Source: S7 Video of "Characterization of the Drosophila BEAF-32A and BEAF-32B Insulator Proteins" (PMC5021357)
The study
BEAF-32A and BEAF-32B are two Drosophila DNA-binding insulator proteins made from one gene; they differ only in their N-terminal parts, which hold the DNA-binding domains. The authors map which regions let BEAF proteins bind each other, test deletion mutants for rescue of flies lacking BEAF, and film tagged versions of both proteins in living embryos.

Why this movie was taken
The authors also filmed early syncytial embryos; this one is a later embryo, during germ band elongation, when cells have distinct G1 and G2 phases. The same embryo carries both transgenes, driven by BEAF's own promoter sequences, along with a wild-type BEAF gene. Left panel, green: 32A-EGFP. Right panel, red: 32B-mRFP, same field. There is no separate DNA, membrane or spindle marker. Live confocal imaging, 40x oil lens; 41 frames. The printed clock runs from 0 to 1600 without a unit; this fits seconds, one frame every 40 s. No scale bar is seen.

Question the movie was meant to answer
Where in the cell are 32A and 32B as cells go through division at this stage, and do the two proteins behave alike?

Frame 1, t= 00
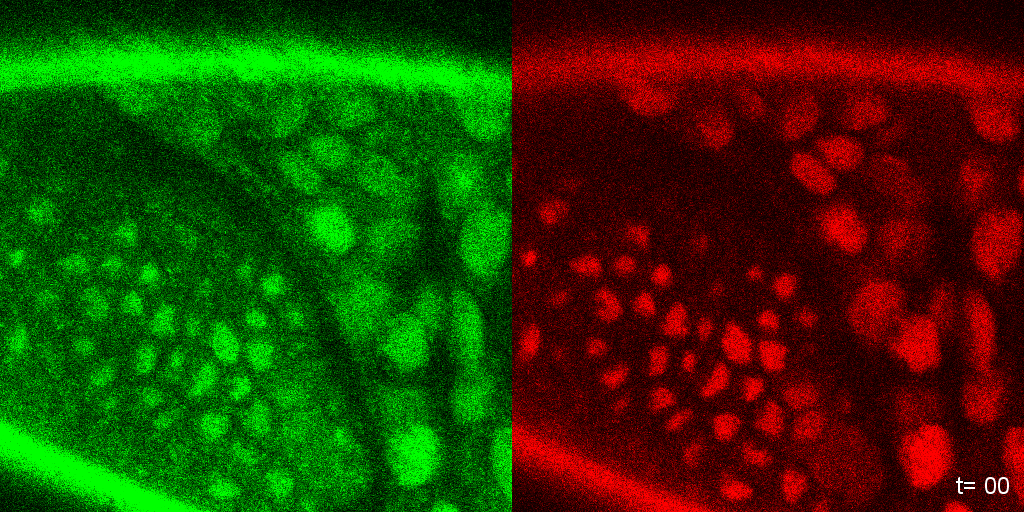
This embryo carries two insulator proteins, BEAF-32A and BEAF-32B, which share most of their sequence but have different DNA-binding domains. BEAF proteins associate with one another and bind many sites, often near promoters, where they help keep neighbouring regulatory domains apart and support gene expression. Mitosis challenges such binding: chromosomes condense, transcription stops and the nuclear envelope becomes permeable, so each protein must either stay on the chromosomes or leave and later return. By germ band elongation, divisions are asynchronous between groups of cells, so this field may catch different cycle stages.

At the start, most cells appear to be in interphase, holding both proteins in well-defined nuclei, and the same nuclei contain 32A-EGFP and 32B-mRFP. The signal fills nuclei fairly evenly, as expected for proteins spread over many sites, though unbound protein would look similar at this resolution. 32A stands out less from its surroundings, but autofluorescence could account for that, as it does for the bright embryo margin. A dark curved boundary, probably a tissue fold, separates a cluster of small nuclei from much larger ones. The small nuclei may belong to recently divided cells or another tissue. A few broad, faint patches could be cells with dispersed BEAF, or nuclei out of focus; only time will tell.

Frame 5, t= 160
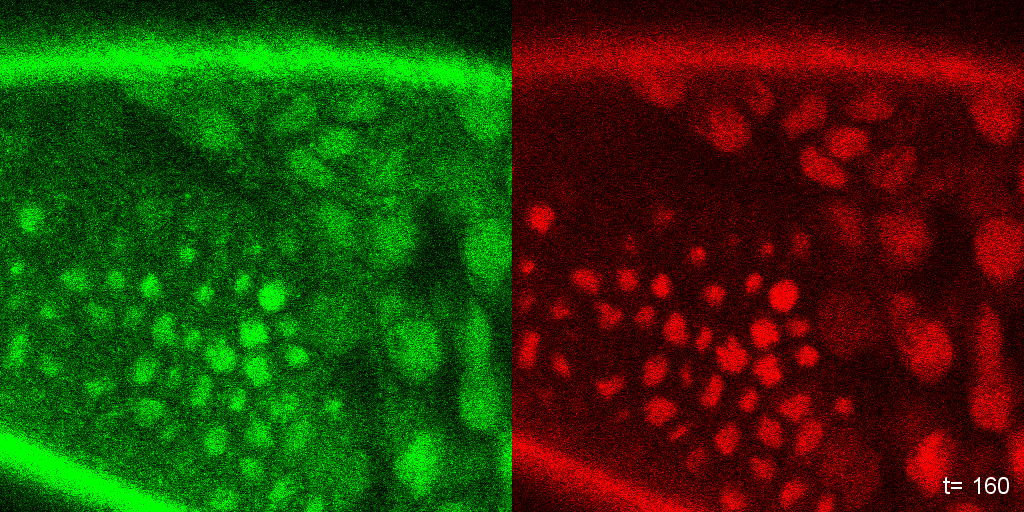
The tissue is moving through the optical section as the germ band elongates, and this probably explains most of the change. Nuclei at the edge of the small-celled cluster facing the fold brighten and enlarge, and new ones appear beside them. Over the same 160 s, a bright large nucleus across the fold fades step by step while a paler neighbour sharpens, and the fold itself loses definition.

Mitosis could contribute. One broad nucleus across the fold loses its outline within about 80 s, and a wide, faint haze lies there afterwards, as expected if envelope breakdown released BEAF into the cytoplasm. The brightest cluster nucleus also swells and rounds, which would fit import after division. However, no condensed chromosome figure or separating daughter pair supports either reading.

32A and 32B rise and fall in the same nuclei, but shared movement would produce this too, so it does not yet show that they behave alike in division.

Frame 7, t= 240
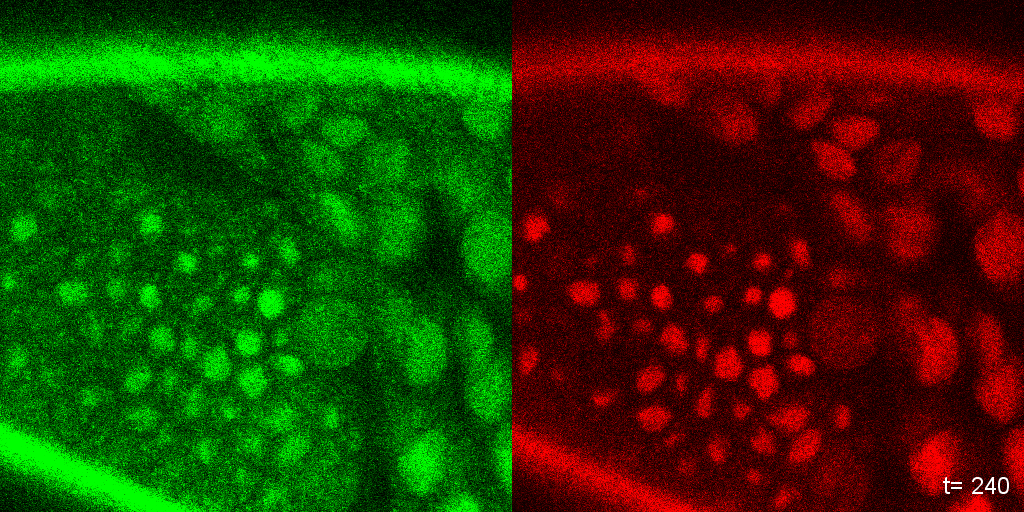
A cell beside the small-nuclei cluster, on the side facing the large nuclei, is now probably in mitosis, with both BEAF proteins spread through its cytoplasm. The haze noted there earlier has sharpened over these 80 s into a pale, round disc, wider than the neighbouring nuclei. Its definite edge argues against a nucleus merely out of focus, and its roundness fits mitotic cell rounding after the nuclear envelope opens. The disc appears in both 32A-EGFP and 32B-mRFP, and neither shows a brighter chromosome plate inside, so most of each protein is probably off the chromosomes. A small bound fraction could be lost in the noise, and without a DNA marker a large, pale nucleus is not excluded. Re-formation of two compact nuclei would settle it. A fainter patch lower in the tissue may be a similar cell.

Within the cluster, nuclei stay intact; those at its upper margin brighten together in both channels, most simply by drifting into focus.

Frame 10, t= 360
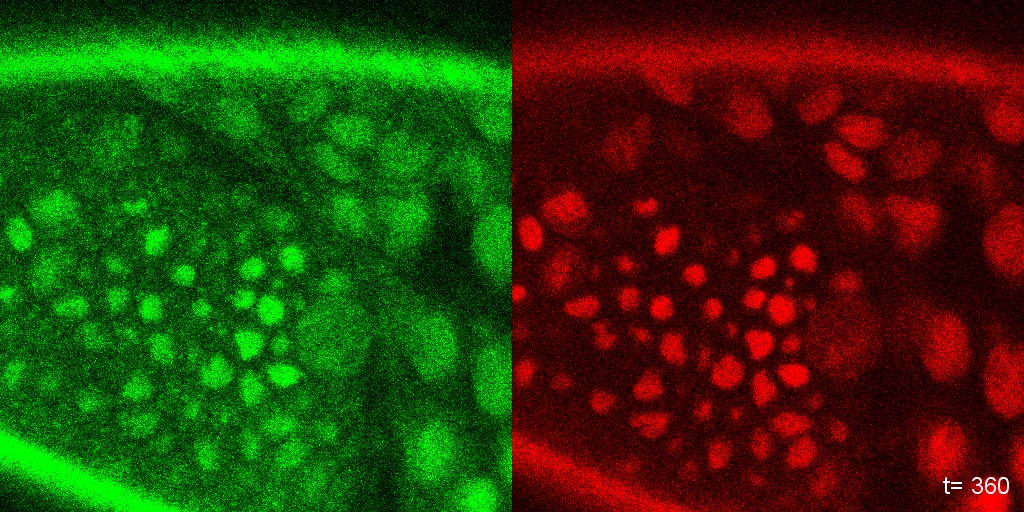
The probable mitotic cell beside the small-nuclei cluster still holds most of both BEAF proteins in a diffuse state, but a small part is no longer evenly spread. Its pale disc keeps a round outline until about t=320, when a brighter patch stands out near its centre, clearest in 32B-mRFP and weaker at the same place in 32A-EGFP. With most 32A and 32B released, this patch could be a fraction still bound to chromosomes gathering toward a metaphase plate, although no DNA marker confirms it. The softer outline at t=360 could be drift in focus or the cell beginning to elongate.

At the cluster's far upper edge, two nuclei come into view by t=280, brighten until t=320, then become wider and paler in both channels by t=360. Their centres dim while the total signal in the better-placed one falls little, so both proteins are probably leaking out as the envelope opens; a nucleus simply leaving focus should lose signal overall. A large, faint nucleus also emerges above them, so some movement through the optical section is happening too.

Most other nuclei retain both proteins, and 32A and 32B still show no visible difference in location.

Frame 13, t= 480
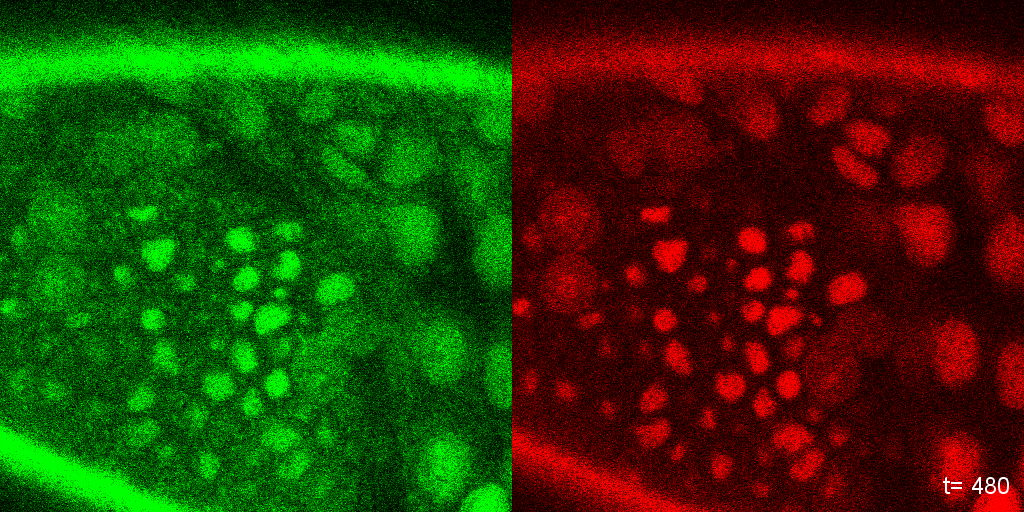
The probable mitotic cell beside the small-nuclei cluster is now dividing. Its pale, round disc lengthens obliquely by t=440 and is clearly two-lobed by t=480, as expected when anaphase elongates the cell and a furrow begins to separate the daughters. This strengthens the mitotic reading and argues against drift alone. The lobe nearer the cluster has a brighter centre in 32B-mRFP, already present at t=400, and 32A-EGFP is weakly raised at the same place by t=440. A small part of both proteins is therefore probably on the segregating chromosomes, although only one of the two expected chromatin masses is clear. Compact daughter nuclei are still missing.

At the cluster's far side, two neighbouring cells enter mitosis: their nuclei, one of them bright at t=320–360, give way to broader, paler, round discs in both channels by t=400. The discs then hold their shape, with a faint central patch of both proteins, which fits release at envelope opening with a small fraction left on chromosomes. Neighbours dividing together fits the mitotic domains known at this stage. Two more pale bodies rise side by side above them at t=400 and merge into one elongated haze by t=440. The bright nucleus appearing above the first cell probably just moved into focus.

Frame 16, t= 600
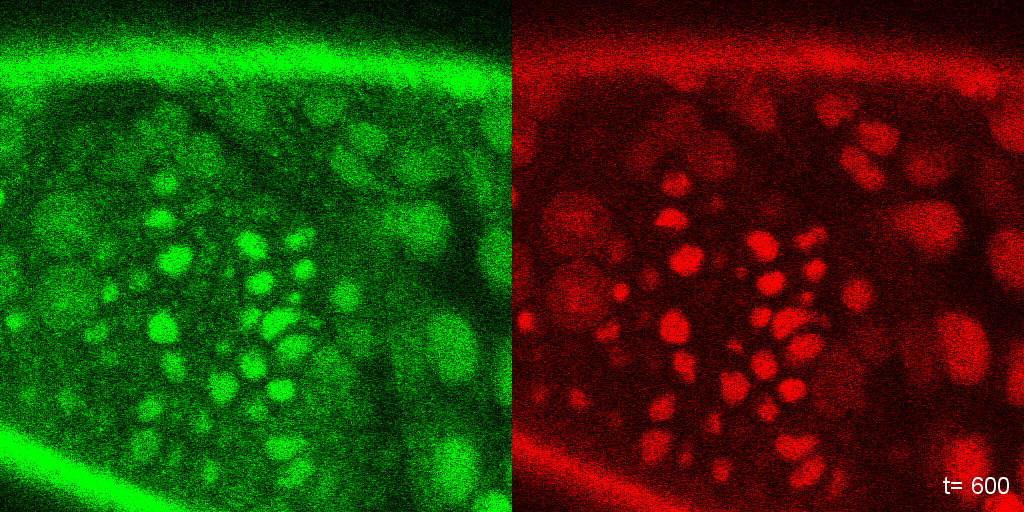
The cell beside the small-nuclei cluster completes its division. The two lobes joined at t=480 become separate pale bodies by t=520–560, a larger one against the cluster and a smaller one on the side of the fold, in both channels. These are probably the two daughters. Both hold 32A and 32B diffusely and neither shows a compact nucleus at t=600, two minutes after furrowing, so most BEAF has not been re-imported in this plane. The compact nucleus that sharpens at the cluster side of the larger daughter from t=560 was already faintly present and probably belongs to a neighbour.

The two mitotic cells at the cluster's far side stay round, with most BEAF diffuse. Each keeps a central patch of 32B, matched more weakly by 32A, throughout this interval. A patch lasting minutes is hard to explain by slow mixing and fits a small fraction bound to chromosomes at or near metaphase.

The long haze above the cluster notches by t=560 and parts again by t=600. It began as two separate bodies, so these are probably neighbours being pushed apart by a compact nucleus rising between them, not a dividing cell. The cluster-edge nucleus that dims by t=520 stays compact, which argues against envelope breakdown.

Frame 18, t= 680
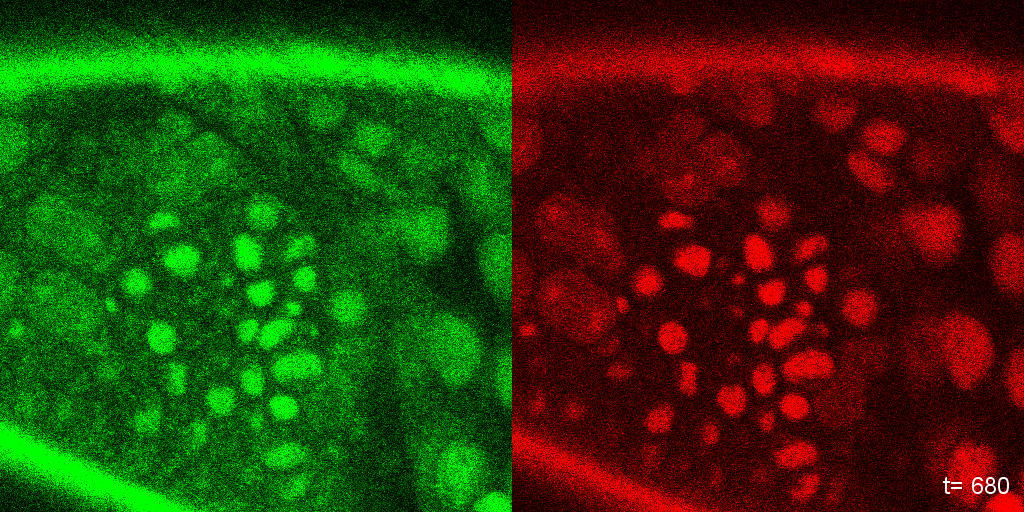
The two mitotic cells on the far side of the cluster pass through anaphase, and a small part of both BEAF proteins travels with the probable chromosomes. In each cell the single central patch of t=600 has split into two by t=640, and by t=680 the two lie close to a full rounded-cell diameter apart while the cell stretches into a long oval. The patches stand out in both 32B-mRFP and 32A-EGFP, most clearly at t=640, and the midzone between them drops to the level of the surrounding cytoplasm. Material that separates this way is better explained by a fraction kept on chromosomes through mitosis than by BEAF first returning to daughter chromatin, though spindle poles are not excluded without a DNA marker. Most of each protein stays diffuse.

Above the cluster, the compact nucleus beneath the two pale lobes is still distinct at t=640 and gives way by t=680 to a broader haze with a brighter centre in both channels. This cell probably enters mitosis.

The two pale daughters beside the cluster remain diffuse to t=640, nearly three minutes after furrowing, then become harder to separate. The neighbouring cluster nucleus widens, and others sharpen nearby.

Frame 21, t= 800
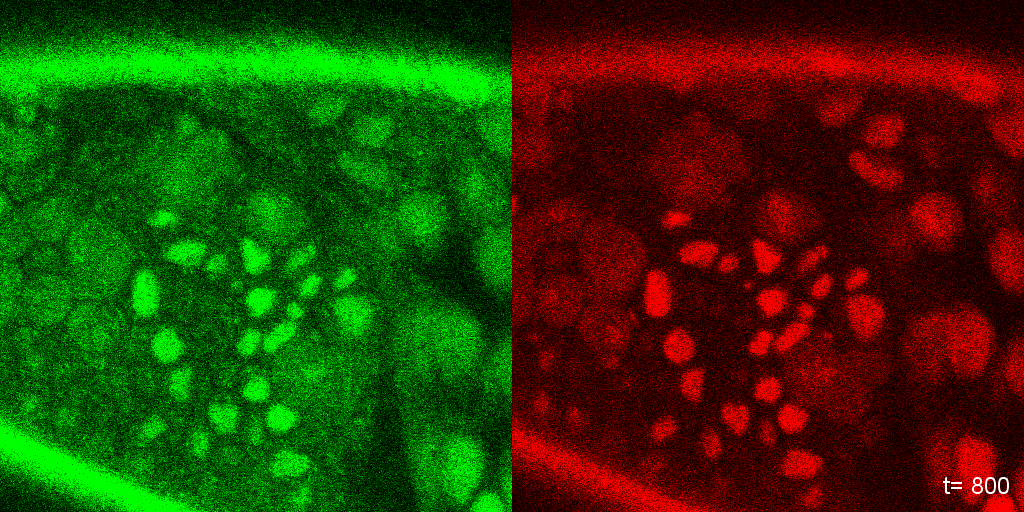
On the far side of the cluster, the two anaphase cells complete cytokinesis. The long ovals pinch at t=720, and by t=760–800 four rounder pale bodies with dark borders lie there in both channels, two from each oval. The separated 32B patches sit inside different daughters and persist to about t=800, so part of this protein probably stays with daughter chromatin; 32A patches are fainter by then. None of the four has a compact nucleus, so most BEAF has not been re-imported.

A cell at the cluster edge facing the fold enters mitosis, giving the clearest view so far of release. Its bright nucleus is intact at t=680 and gone at t=720, replaced by a broad haze in both channels. 32A and 32B therefore leave together within one 40 s step, as expected once the nuclear envelope opens. Both stay somewhat concentrated centrally through t=800. The nucleus at the cluster's upper edge follows: it is bright at t=760 and a larger, paler disc with a bright core at t=800, so neighbours enter mitosis minutes apart.

Above the cluster, a broad round disc now fills the place where a compact nucleus was lost by t=680. It is probably that cell rounding up in mitosis and crowding the two earlier pale lobes.

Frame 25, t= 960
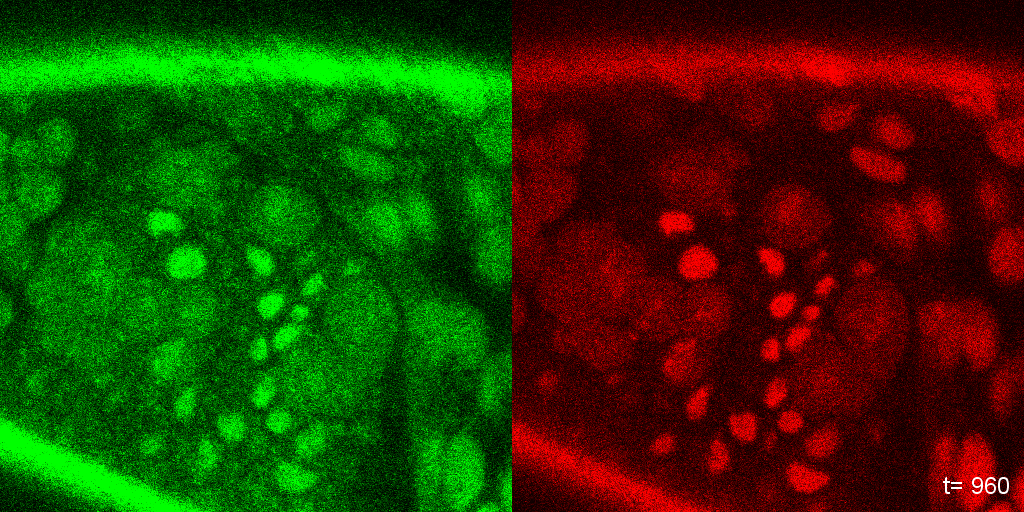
A wave of mitotic entry now runs through the cells around the small-nuclei cluster, and both BEAF proteins leave their nuclei each time. Two compact nuclei still present at t=800, one at the cluster edge facing the fold and the bright elongated one on the opposite side, are gone by t=840; broad, pale cells take their places in both channels. At this time resolution, 32A and 32B leave together, as expected after envelope opening. A nucleus just below the latter stays bright until t=920, then turns paler and wider at t=960, probably caught partway through release.

A minor central concentration persists after release. The cell at the cluster's upper edge still has a brighter core at t=960, almost three minutes after opening, in 32A as well as 32B, and the cell opened at t=840 on the fold side also keeps one. Persistence over minutes weakens slow mixing and favours a small fraction on chromosomes.

On the far side, the four daughters are still separately outlined at t=840 without compact nuclei. By t=880–960 a large pale cell, probably another mitotic neighbour, crowds in and their borders are lost, so their BEAF cannot be followed further. Smaller bordered bodies farther out may be other daughters or cells drifting in.

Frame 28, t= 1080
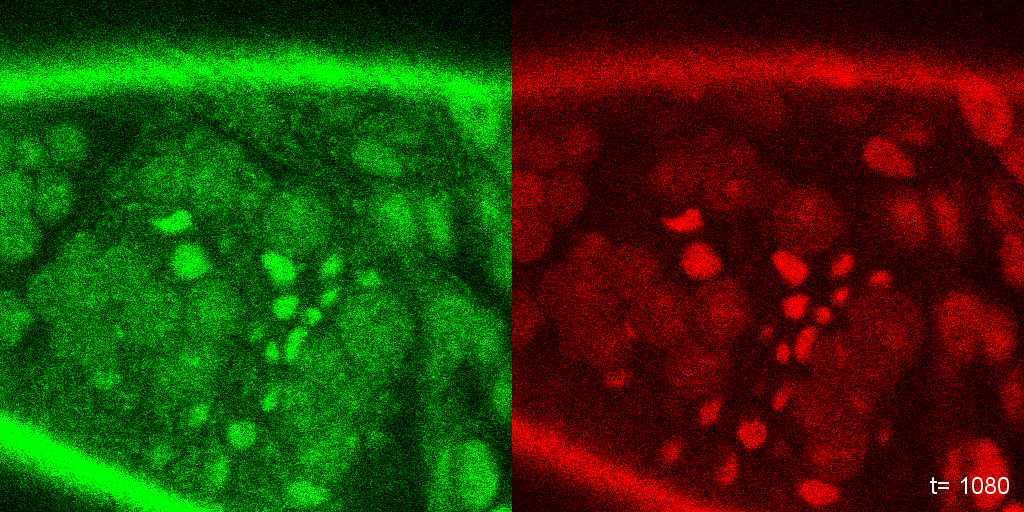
Cells that released BEAF earlier now reach anaphase, about five to six minutes after their nuclear envelopes opened. In the round cell above the cluster, one central patch becomes two between t=960 and t=1000, and these lie still farther apart at t=1040; the cell looks two-lobed by t=1080. The cell on the fold side that opened at t=720 also lengthens, with two faint patches by t=1000–1040. In the first of these the patches show in both 32A and 32B, as expected if a small part of each protein rides on separating chromosomes, while most stays diffuse.

Mitotic entry meanwhile reaches the cluster's lower edge. The larger of two nuclei on the side facing the fold is compact at t=1000 and replaced at t=1040 by a broad pale cell with a brighter core in both channels, so 32A and 32B leave within the same 40 s. Its smaller neighbour shrinks before it vanishes, more like loss of focus. On the opposite side, the nucleus caught paling at t=960 becomes a round, diffuse disc by t=1040, supporting partial release.

One intact nucleus on that side bends into a crescent, probably squeezed by rounded mitotic neighbours. Nuclei sharpening at the cluster's upper edge probably drift into focus. No compact daughter nuclei are seen.

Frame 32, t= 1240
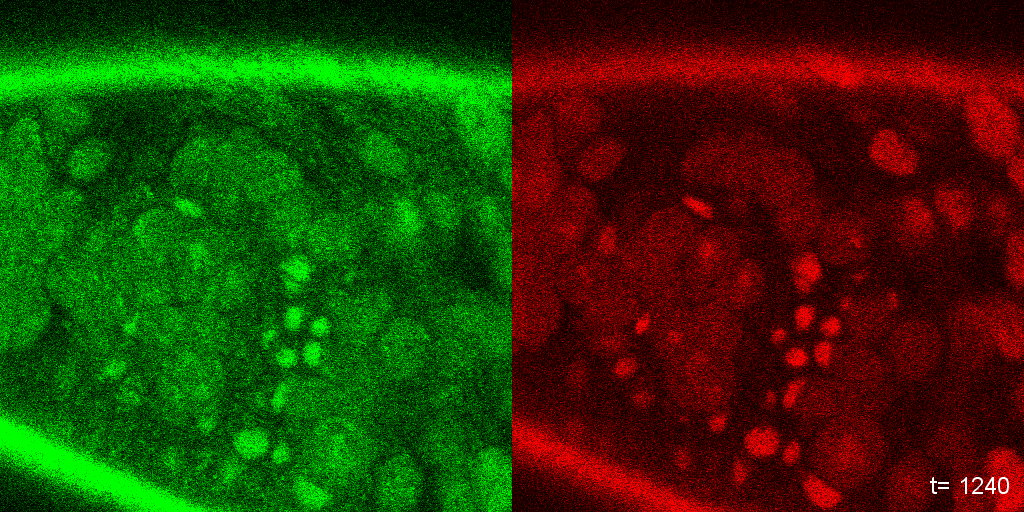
Several cells divide in this interval. The cell at the cluster's upper edge, round since t=800, has two patches of BEAF at opposite ends of an oval by t=1160, pinches at t=1200 and forms two pale bodies by t=1240. Its fold-side neighbour, which opened at t=840, lengthens by t=1160 and separates into two pale discs by t=1200–1240. The cell below it, opened at t=720, is cleft by t=1120. The smaller discs around here are therefore probably daughters. Release to anaphase takes about six minutes in the upper cell, close to the five minutes between envelope breakdown and anaphase in germ-band cells [PMC11165716]. Most BEAF stays diffuse in the daughters and none has a compact nucleus.

On the opposite side, the nucleus just below the crescent is compact at t=1160 and at t=1200 is a narrow bright patch within a paler disc, in both channels. Both proteins therefore leave mostly within 40 s, and the patch that persists to t=1240 fits chromosomes at or near metaphase keeping some 32A and 32B.

The crescent flattens into a thin sliver but keeps its signal, so it is probably an interphase nucleus pressed between mitotic cells. Two small nuclei at the cluster's fold-facing edge shrink as they fade, which suggests loss of focus.

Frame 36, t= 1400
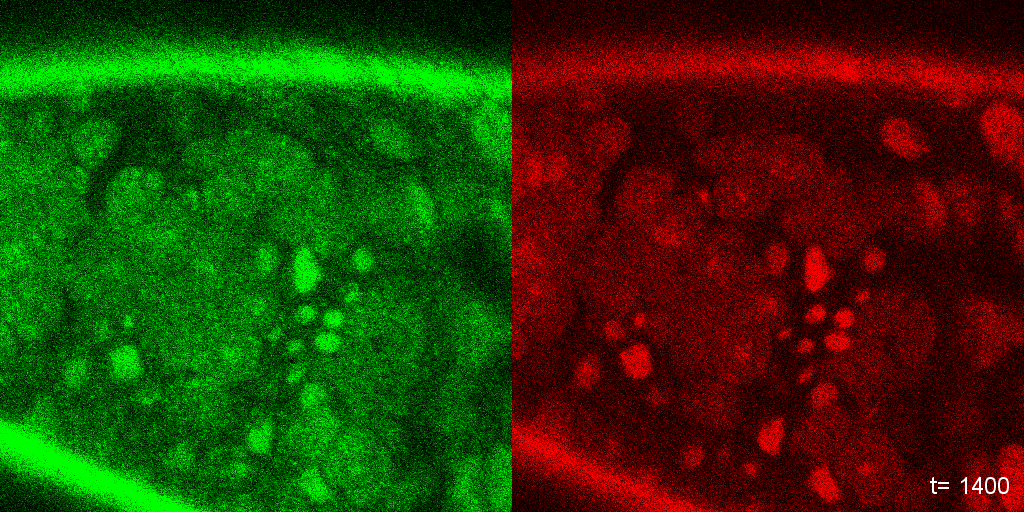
The cell at the cluster's lower edge that released BEAF at t=1040 now divides. Its round outline and central patch last to t=1240; by t=1320–1360 the cell is a long oval with two patches moving toward its ends, and at t=1400 it is pinching into two pale bodies. 32A and 32B are both raised in the patches, so a small part of each again seems to travel with the chromosomes, about five minutes after envelope opening.

A cell beside the squeezed crescent enters mitosis. Its compact nucleus comes into view by t=1280, holds both proteins until t=1320, shrinks at t=1360 and by t=1400 lies as a faint core in a broad, round pale disc, in 32B-mRFP and more weakly in 32A-EGFP. The crescent fades while shrinking, more like loss of focus.

By t=1400, two small nuclei appear on either side of the cluster's elongated uppermost nucleus, in both channels. They lie far apart and were barely visible at t=1360, so movement into focus is likelier than a daughter pair. A lower cluster nucleus dims and returns within 80 s, showing how strongly focus alone can affect this signal.

The daughter discs on the fold side stay diffuse to about t=1360 without compact nuclei, then lose their outlines among their neighbours.

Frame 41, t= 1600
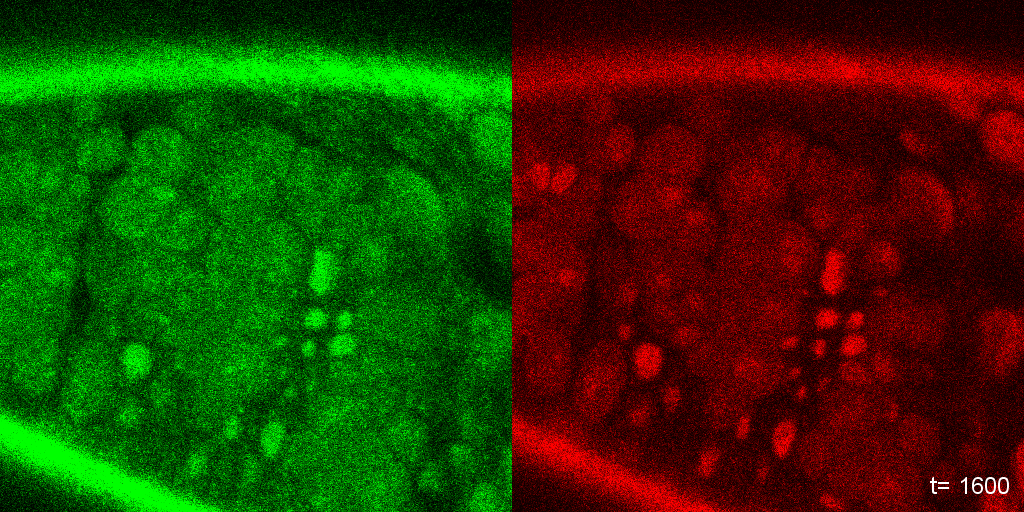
A cell beside the cluster's elongated uppermost nucleus releases both BEAF proteins, one of the clearest mitotic entries here. Its nucleus brightens until t=1440 and at t=1480 has become a broad pale disc with a brighter core, which persists to the end. 32A and 32B leave within the same 40 s, as expected when the envelope opens. The nucleus on the other side fades, returns at t=1560 and pales again, so focus cannot be separated from release.

At the cluster's lower edge, the cell that was pinching at t=1400 is two pale bodies with a dark border between them at t=1440–1480. Neither rebuilds a compact nucleus before the border is lost, so most BEAF stays outside any visible nucleus for at least a minute or so after cleavage.

Return to nuclei is still not shown. On the far side of the cluster, two adjacent compact bodies, already visible at t=1400, sharpen within a diffuse patch by t=1560; 32B is strong in both and 32A slightly raised. Their division was not seen, and they lie only about a third as far apart as the separated patches of late-anaphase cells here, so neighbouring nuclei moving into focus are as likely as daughters.

Several small cluster nuclei stay intact throughout. 32A and 32B share the same states at every stage seen.

